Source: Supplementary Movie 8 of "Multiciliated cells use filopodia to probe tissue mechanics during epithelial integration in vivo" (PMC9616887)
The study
The authors film live Xenopus laevis embryos (early neurula) in which multiciliated cell (MCC) precursors move up from the basal layer and integrate into the superficial epithelium of goblet cells. They combine imaging, perturbations and a vertex-based model to study how the two cell types interact mechanically.

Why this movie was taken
It gives a close side view of an integrating MCC and an overlying epithelial vertex, where goblet cells meet. No perturbation is described. It is an orthogonal (XZ) confocal view, apical side up. Left: composite, with MCC F-actin (α-tubulin::LifeAct-RFP, MCC-specific) in green and LSR, a vertex protein (nectin::LSR-GFP, expressed in goblet cells), in magenta. Middle: LSR alone, in a fire intensity scale. Right: MCC F-actin alone, in gray. LSR forms a string-like structure extending basolaterally at the vertex. The printed clock runs from 0 to 7 min. Scale bar 5 µm according to the movie description (a related figure panel gives 2 µm).

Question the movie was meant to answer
How do the MCC's F-actin and the LSR-labelled vertex behave relative to each other over time, in position, shape and brightness?

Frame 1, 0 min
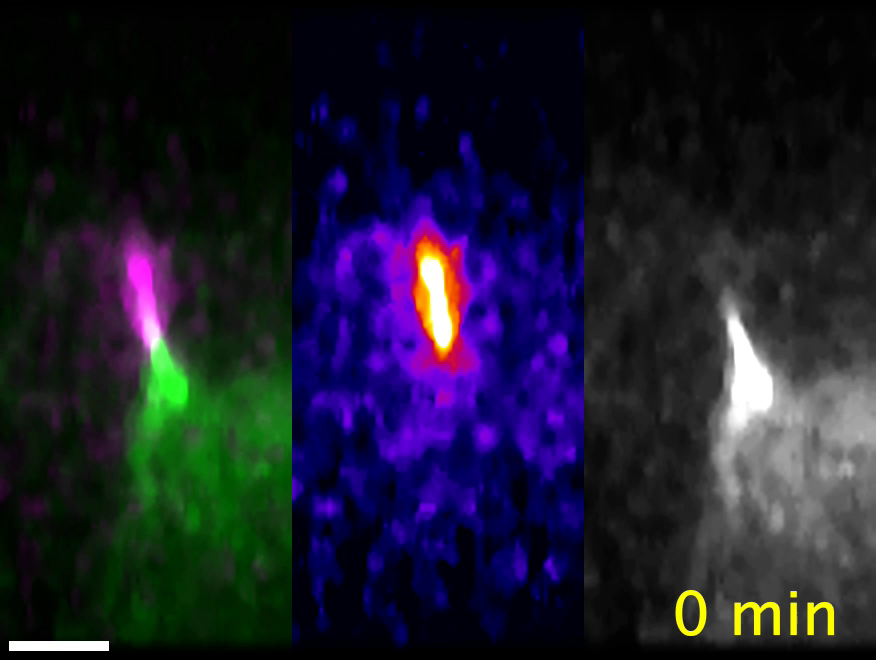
The skin of the Xenopus embryo is assembling from two layers. MCC precursors born beneath the surface push up between goblet cells, which form a sealed superficial sheet, and enter where several goblet cells meet. LSR (angulin-1) marks these vertices; in other epithelia it recruits tricellulin to seal the corner, and here it runs down the vertex as a string toward the basal side. F-actin is reported only in the MCC, so its actin can be told apart from that of the goblet cells. The experiment asks whether the MCC simply passes through a vertex or grips and pulls on it, which should show as linked changes in position, shape and brightness.

At the start, the MCC is already in contact with the vertex, or too close to resolve a gap. Its F-actin is concentrated in a tapered apical protrusion, far brighter than the diffuse signal of the cell body below and to one side. The protrusion's tip meets the basal end of the LSR string, where the two signals overlap briefly, and string and tip lie along nearly the same slanted line. That alignment would suit a link under tension, but one frame cannot distinguish pulling from pushing or from climbing along the vertex.

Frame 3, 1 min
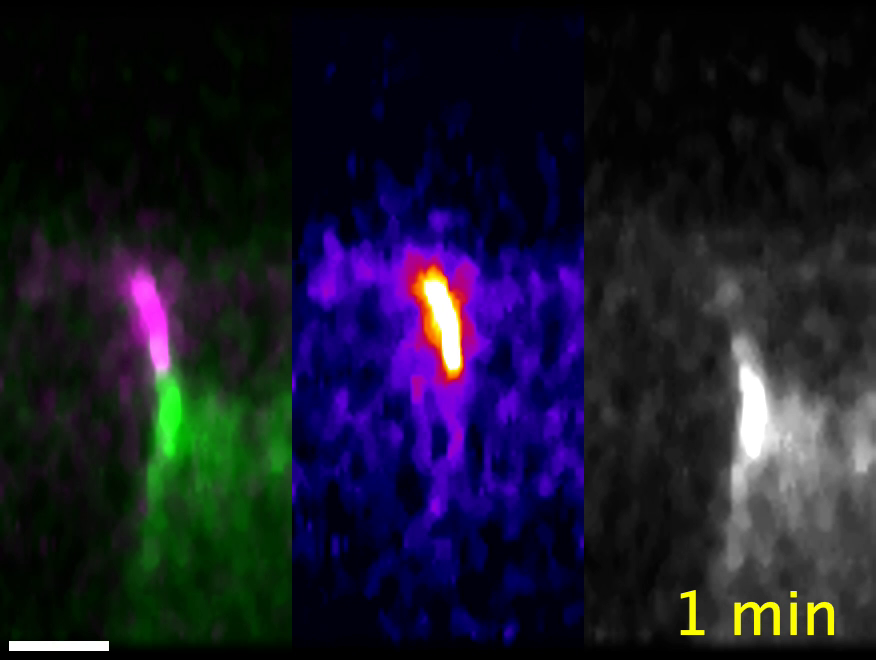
The MCC is remodelling its leading protrusion while keeping hold of the vertex. Its bright F-actin first spreads into a broader wedge, then narrows by 1 min into a slim rod in line with the LSR string, with a dimmer tip still running alongside the string's basal end. Such fast swelling and thinning probably reflects actin assembly followed by disassembly or actomyosin contraction, although a protrusion shifting partly out of this optical section would look similar.

Between the broad and slim stages, the string moves basally by about 0.9 µm and the dense actin tip by about 1.4 µm, without separating. The LSR string keeps roughly its length and brightness, so the vertex is not clearly being stretched. The faint surface signal of the goblet sheet also sinks by roughly half a micrometre, so sinking of the whole tissue, or focal drift, explains a good part of this descent. What remains could be an MCC pulling the vertex inward as its protrusion shortens. The persistent alignment supports attachment; the shared movement alone does not.

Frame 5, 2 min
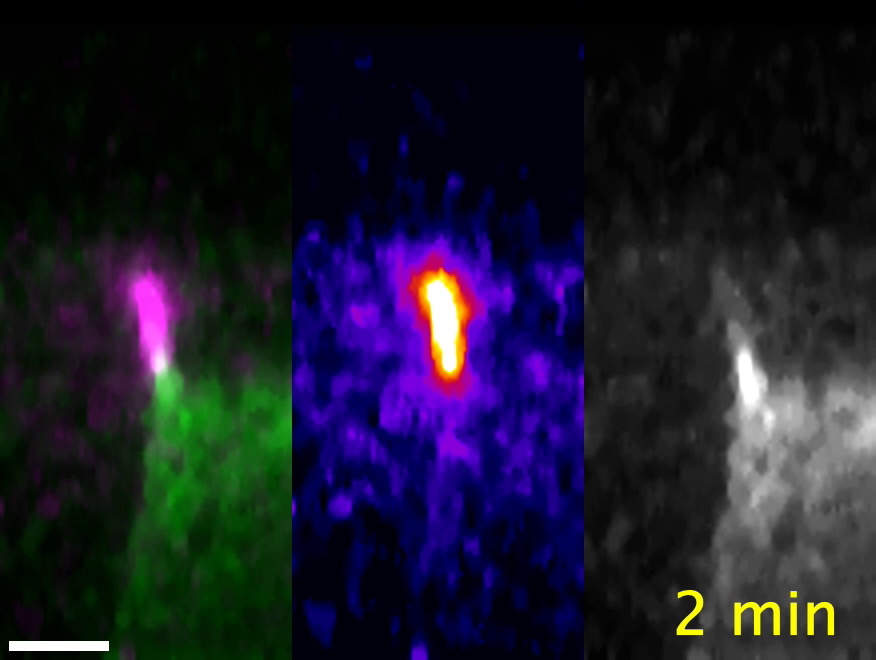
The MCC is turning over its leading actin and rebuilding it closer to the vertex. The dense F-actin rod breaks down to a few bright spots at the cell's shoulder, leaving only a dim, slender extension toward the LSR string. By 2 min, a shorter bright spike has formed about 1–2 µm more apically and now overlaps the string's basal end, while a fainter tip reaches further along the string. Within a minute, this probably reflects pulsed assembly and disassembly, with the MCC renewing its grip as it probes upward, although part of the rod may have briefly left the section.

The goblet-cell vertex responds little. LSR stays bright and nearly the same length, becomes slightly more upright and shifts only marginally. The vertex does not visibly recoil when the rod dims, so brightness alone does not report pulling; the dim extension may hold the link, or the earlier basal movement may have been partly tissue drift.

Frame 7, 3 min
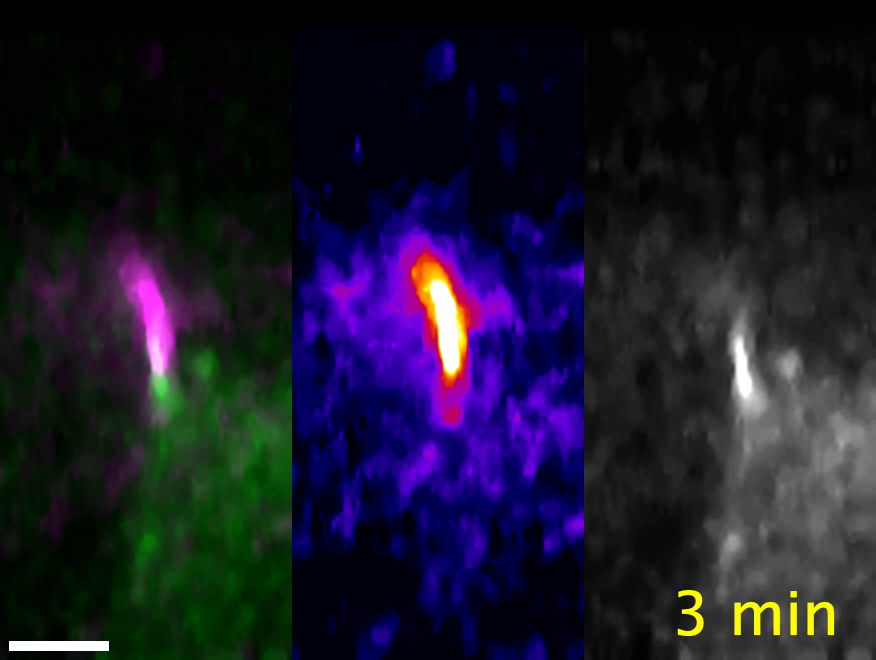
The goblet-cell vertex now begins to change shape where the MCC holds it, the first sign that it may be stretched. The LSR string becomes slimmer and slightly curved, and a dim tail grows progressively from its basal end, reaching about 1.5 µm deeper by 3 min. Its apical end creeps up slightly and dims, so the string elongates rather than simply sinking with the tissue, as drift would predict.

The MCC keeps a narrow, bright F-actin spike at this site. The spike now overlaps more of the basal string and its new tail, while actin in the adjacent shoulder fades and the cell body's upper edge looks lower. The MCC has probably concentrated its actin at the attachment and is drawing vertex membrane toward itself, thinning the string. LSR delivery or internalisation along the vertex, or a tilt of the structure into this section, could also produce the tail, so pulling is better supported but not proven.

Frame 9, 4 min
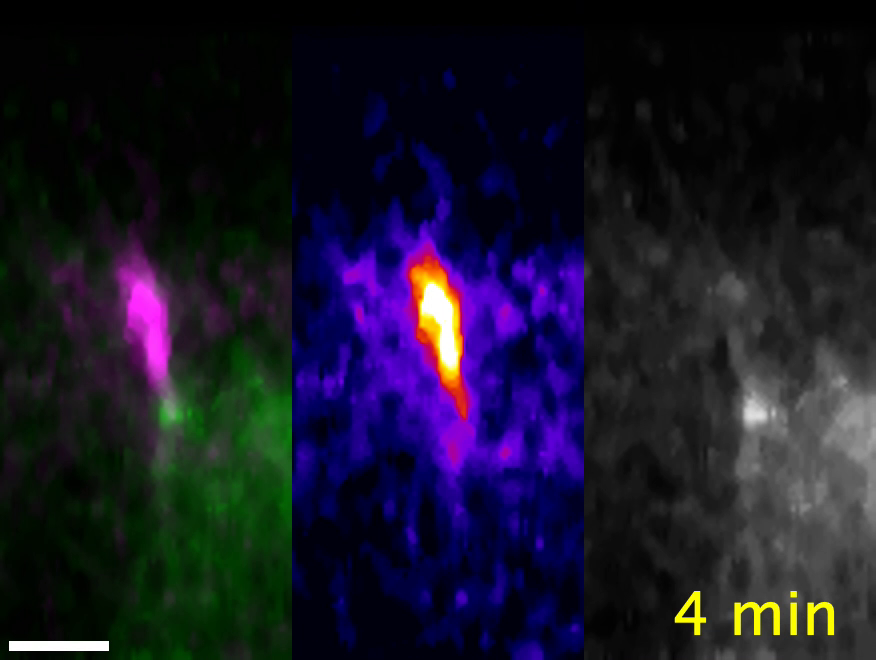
LSR floods into the drawn-out tail of the goblet-cell vertex and then leaves it again, while a thin link to the MCC persists. The MCC's narrow F-actin spike first disperses, and actin appears as a band along its shoulder that meets the string's basal end. Strong LSR signal now fills the former dim tail, so the bright string grows from about 6 to 8 µm and straightens. It reaches hardly deeper than the tail already did, and its apical part dims meanwhile. That suits LSR or membrane flowing basally along an already extended vertex, or the string tilting fully into the section, better than a large new stretch. Tissue drift would not lengthen it. The contact outlasts the spike, so shoulder actin may help hold it, but load is not measured.

By 4 min, the MCC has gathered actin into a compact patch almost half a scale bar deeper than the earlier spike. The brightest LSR shortens back by about 2 µm and thickens apically, leaving a tapered thread and a very faint basal patch beside this actin. The thread still reaches nearly as deep as before. The vertex has therefore not clearly sprung back: signal has moved apically while the link keeps its reach, either through partial relaxation of the upper string or through LSR trafficking.

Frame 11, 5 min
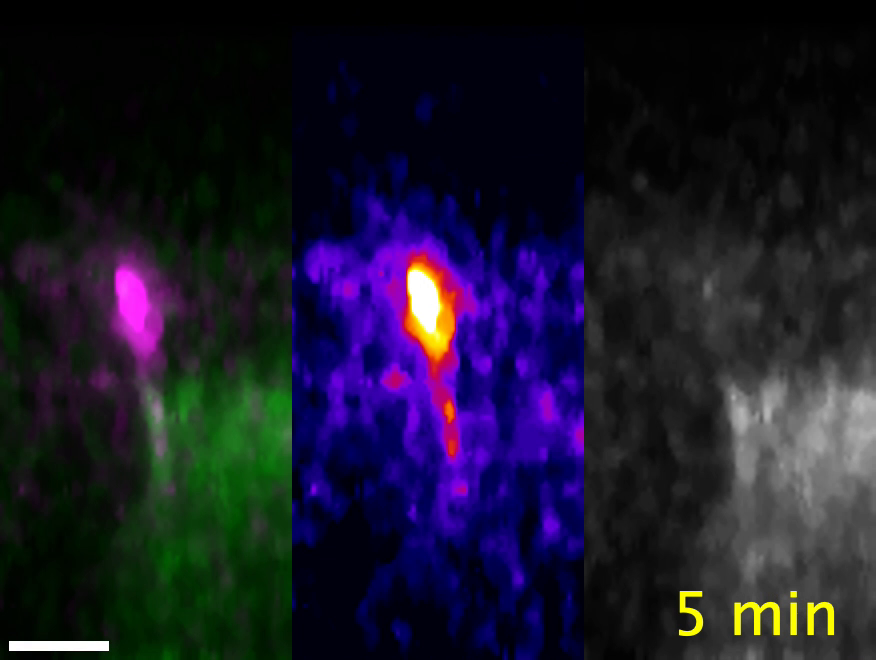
The vertex now separates into a compact apical knot and a thin basal tether, while the MCC widens its contact from one point to a length of its own edge. The brightest LSR shortens and rounds up apically. A neck thins below it, and the faint basal patch becomes a dim, beaded thread that first bends toward the MCC, then straightens along its flank. The thread reaches nearly 2 µm deeper than at 4 min while the knot shifts slightly apically, so the two parts move in opposite directions. This fits a relaxing upper string with a tether still held below. The beads could be clustered LSR, vesicles carrying it, or membrane drawn thin.

The MCC disperses its compact actin patch, passes through a brief thin spike, and by 5 min has spread actin along its shoulder and down about 4 µm of the edge beside the thread. Its corner stays at about the same depth, so the cell is not visibly climbing along the tether. The knot does not descend, so any pull now draws out the thin basal part rather than lowering the vertex whole.

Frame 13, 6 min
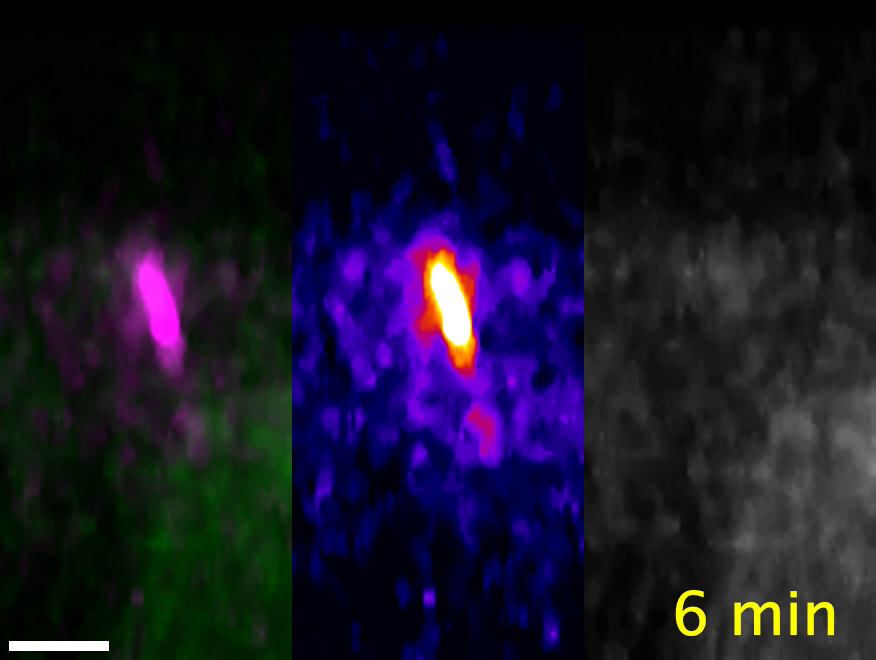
The visible LSR link between vertex and MCC gives way, leaving an LSR fragment on the MCC's side. The thin neck is lost first, isolating a fragment about 2.5 µm long next to a bright actin spot at the MCC's edge. By 6 min the fragment has faded to a dim patch little brighter than the background, at nearly the same depth and still beside that edge. It may stay bound to the MCC, be taken up by it, or disperse. The link could also persist below detection or outside this section.

The main LSR string dims and lengthens slightly, then refills into a bright, slanted rod. Its basal end does not spring upward at the moment the link disappears. The tether may have carried little load by then, or a faint, still-connected part may have kept the string in place; half a minute between images cannot separate these.

The MCC loses its actin spot and dense shoulder, and its edge becomes diffuse. Actin at the edge falls by about two-thirds, while the deeper cell body dims by only about a fifth. The edge loss therefore probably reflects actin disassembly and release of grip, with bleaching or movement out of section contributing to the general dimming.

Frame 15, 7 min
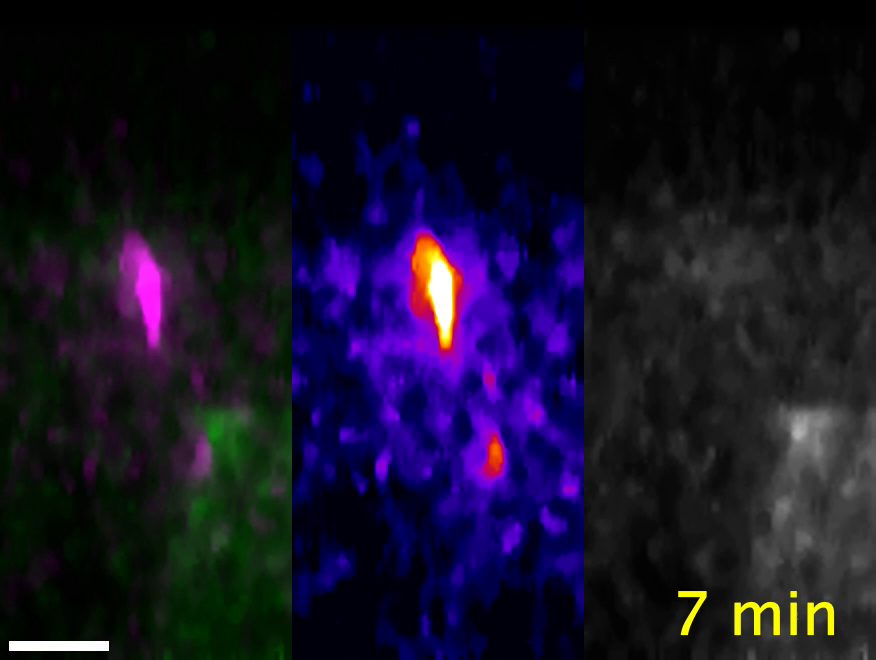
The MCC draws back from the vertex and rebuilds actin at its edge, with LSR still beside it. Its shoulder first sinks by about a micrometre and its flank retreats sideways by about 1.5 µm, then dense F-actin returns in a sharp corner at its leading edge. This local recovery fits another pulse of assembly and argues against bleaching as the main cause of the earlier loss at the edge, although the cell body itself stays dim.

A dim LSR patch first appears deeper with this edge, then a compact, brighter one lies just below the actin corner, about 1.5 µm deeper than at 6 min. It is probably the same fragment, bound to the MCC or clustered in a vesicle, but its faintness in between makes its identity less certain, and whether it is inside the cell cannot be seen.

Meanwhile, the goblet-cell string shortens. A diffuse LSR trail briefly extends toward the fragment, then clears to one small spot, while the main string slims and its basal tip rises by nearly 1 µm. Its apical end rises too, by about half as much, so part of this is movement of the whole vertex. The gap widens from about 1.5 to 4 µm, mostly because the MCC-side LSR moves away. A faint bridge may have persisted until now and then slackened, although LSR redistribution or tilting could also shorten the string. Force is not measured.

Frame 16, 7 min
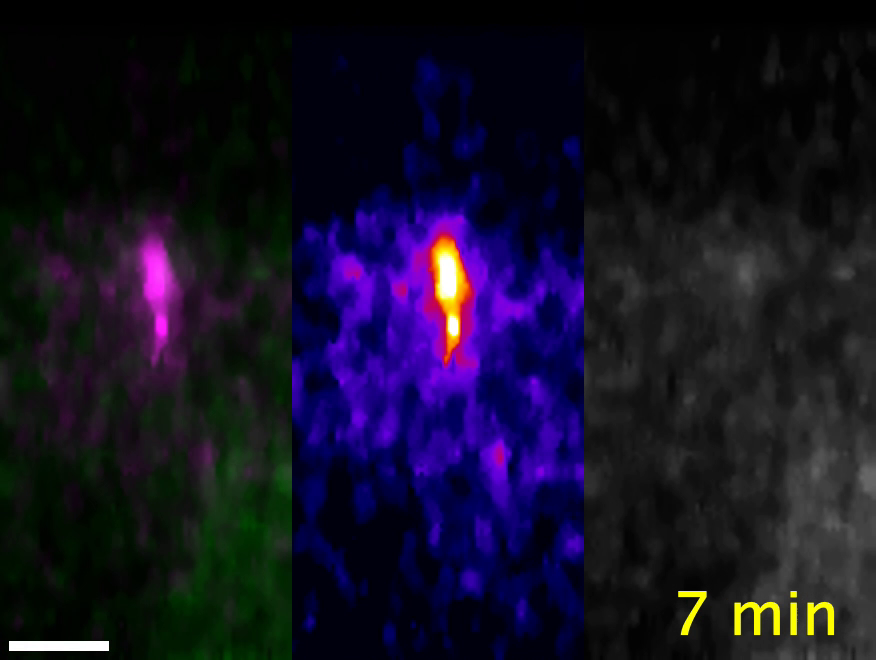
The MCC ends the movie disengaged from the vertex, its latest actin pulse already over, and its flank has drawn back by about another micrometre. Within the same printed minute, the sharp F-actin corner disperses into a diffuse edge while the deeper cell body keeps its brightness. That fits local actin disassembly better than bleaching, although a shift of the corner out of section could contribute. The LSR fragment beside it fades but keeps nearly the same depth, which suits dispersal, internalisation or loss from the section better than recoil toward the vertex.

The goblet-cell vertex still reshapes. Its string becomes more upright and forms a thick apical part, a neck, a small bright bead and a fine tail reaching about half a micrometre deeper, while its apical end stays put. No bright MCC actin or continuous LSR bridge reaches this tail, so beading and modest lengthening need not report active pulling; LSR clustering, trafficking or tilt could produce them. The string's earlier shortening is thus partly reversed and looks less like simple elastic recoil. The tail and thread drawn out beside MCC actin earlier remain the better evidence for pulling.

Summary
MCC precursors enter the goblet-cell sheet at vertices, where they must attach and open space. Here an MCC holds one vertex through an actin-rich protrusion, reshapes it locally, then loses visible contact and draws back. At 0 min its dense F-actin tip overlaps the basal end of the LSR string. By 1–2 min both lie deeper, but the goblet-sheet surface sinks too, while MCC actin thins and re-forms, probably through pulsed assembly and disassembly. Toward 3 min a dim LSR tail grows about 1.5 µm basally beside the actin spike; it then fills with LSR, and by 4 min the bright signal has returned apically, leaving a tapered thread. Around 5 min this is a thin, beaded tether along the MCC's flank, reaching deeper while the apical knot rises slightly. By 6 min the visible link has parted, MCC actin is diffuse and a faint LSR patch remains beside the MCC. The MCC's flank then retreats sideways by about 2 µm. Actin briefly recovers near 7 min, then disperses. The string ends apical to the MCC with a neck and bead, its upper end near its starting depth. Integration is not completed here.

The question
Partly answered. MCC actin and LSR stay aligned and touching (0–2 min), the string gains a basal tail at the contact (2–3 min), and this thins to a tether (4–5 min). They separate as edge actin fades and the MCC withdraws (5–7 min). This fits gripping and probable pulling, with the vertex deforming locally. In the companion 3D movie (Supplementary Movie 7), a string touching MCC actin lengthens while a neighbouring vertex without MCC contact keeps its length, which supports local pulling over general drift. Brightness is not simply coupled: LSR stays strong at 2 min despite weaker actin, and is bright at 6 min when actin is diffuse. The 0–2 min descent is at least partly shared by the sheet. The filling and emptying of the tail (3–4 min) may be LSR flow or tilt rather than stretch and recoil. MCC body signal falls by about a third to a half over the movie, so bleaching or retreat contributes to its dimming. Force is not measured, so the movie supports mechanical coupling without proving it.

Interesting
First, an LSR fragment is left beside the MCC after the link parts (6–7 min). The MCC may tear off or take up goblet-cell membrane, or goblet cells may shed it. Epithelial cells can internalise claudins together with a neighbour's membrane [PMC5557494], so uptake is plausible. Confidence is low, because the patch is barely above background at 6 min; a membrane marker for each cell type, 3D imaging and endocytosis inhibition in MCCs would test this.

Second, MCC actin repeatedly concentrates and disperses within about a minute, including a brief recovery near 7 min. Pulses could let the cell renew its grip. I am moderately sure of the fluctuations, less of their cause, because the protrusion may leave the section. Fast volumetric imaging with a myosin reporter, and MCC-specific Arp2/3, formin or myosin inhibition, would help.

Third, LSR forms necks and beads, even without bright MCC actin nearby (7 min). The vertex may hold mobile LSR clusters or remodel its membrane after strain. Confidence is moderate for shape, low for mechanism; photobleaching recovery, co-imaged tricellulin and laser cutting of the tether would separate trafficking from tension.

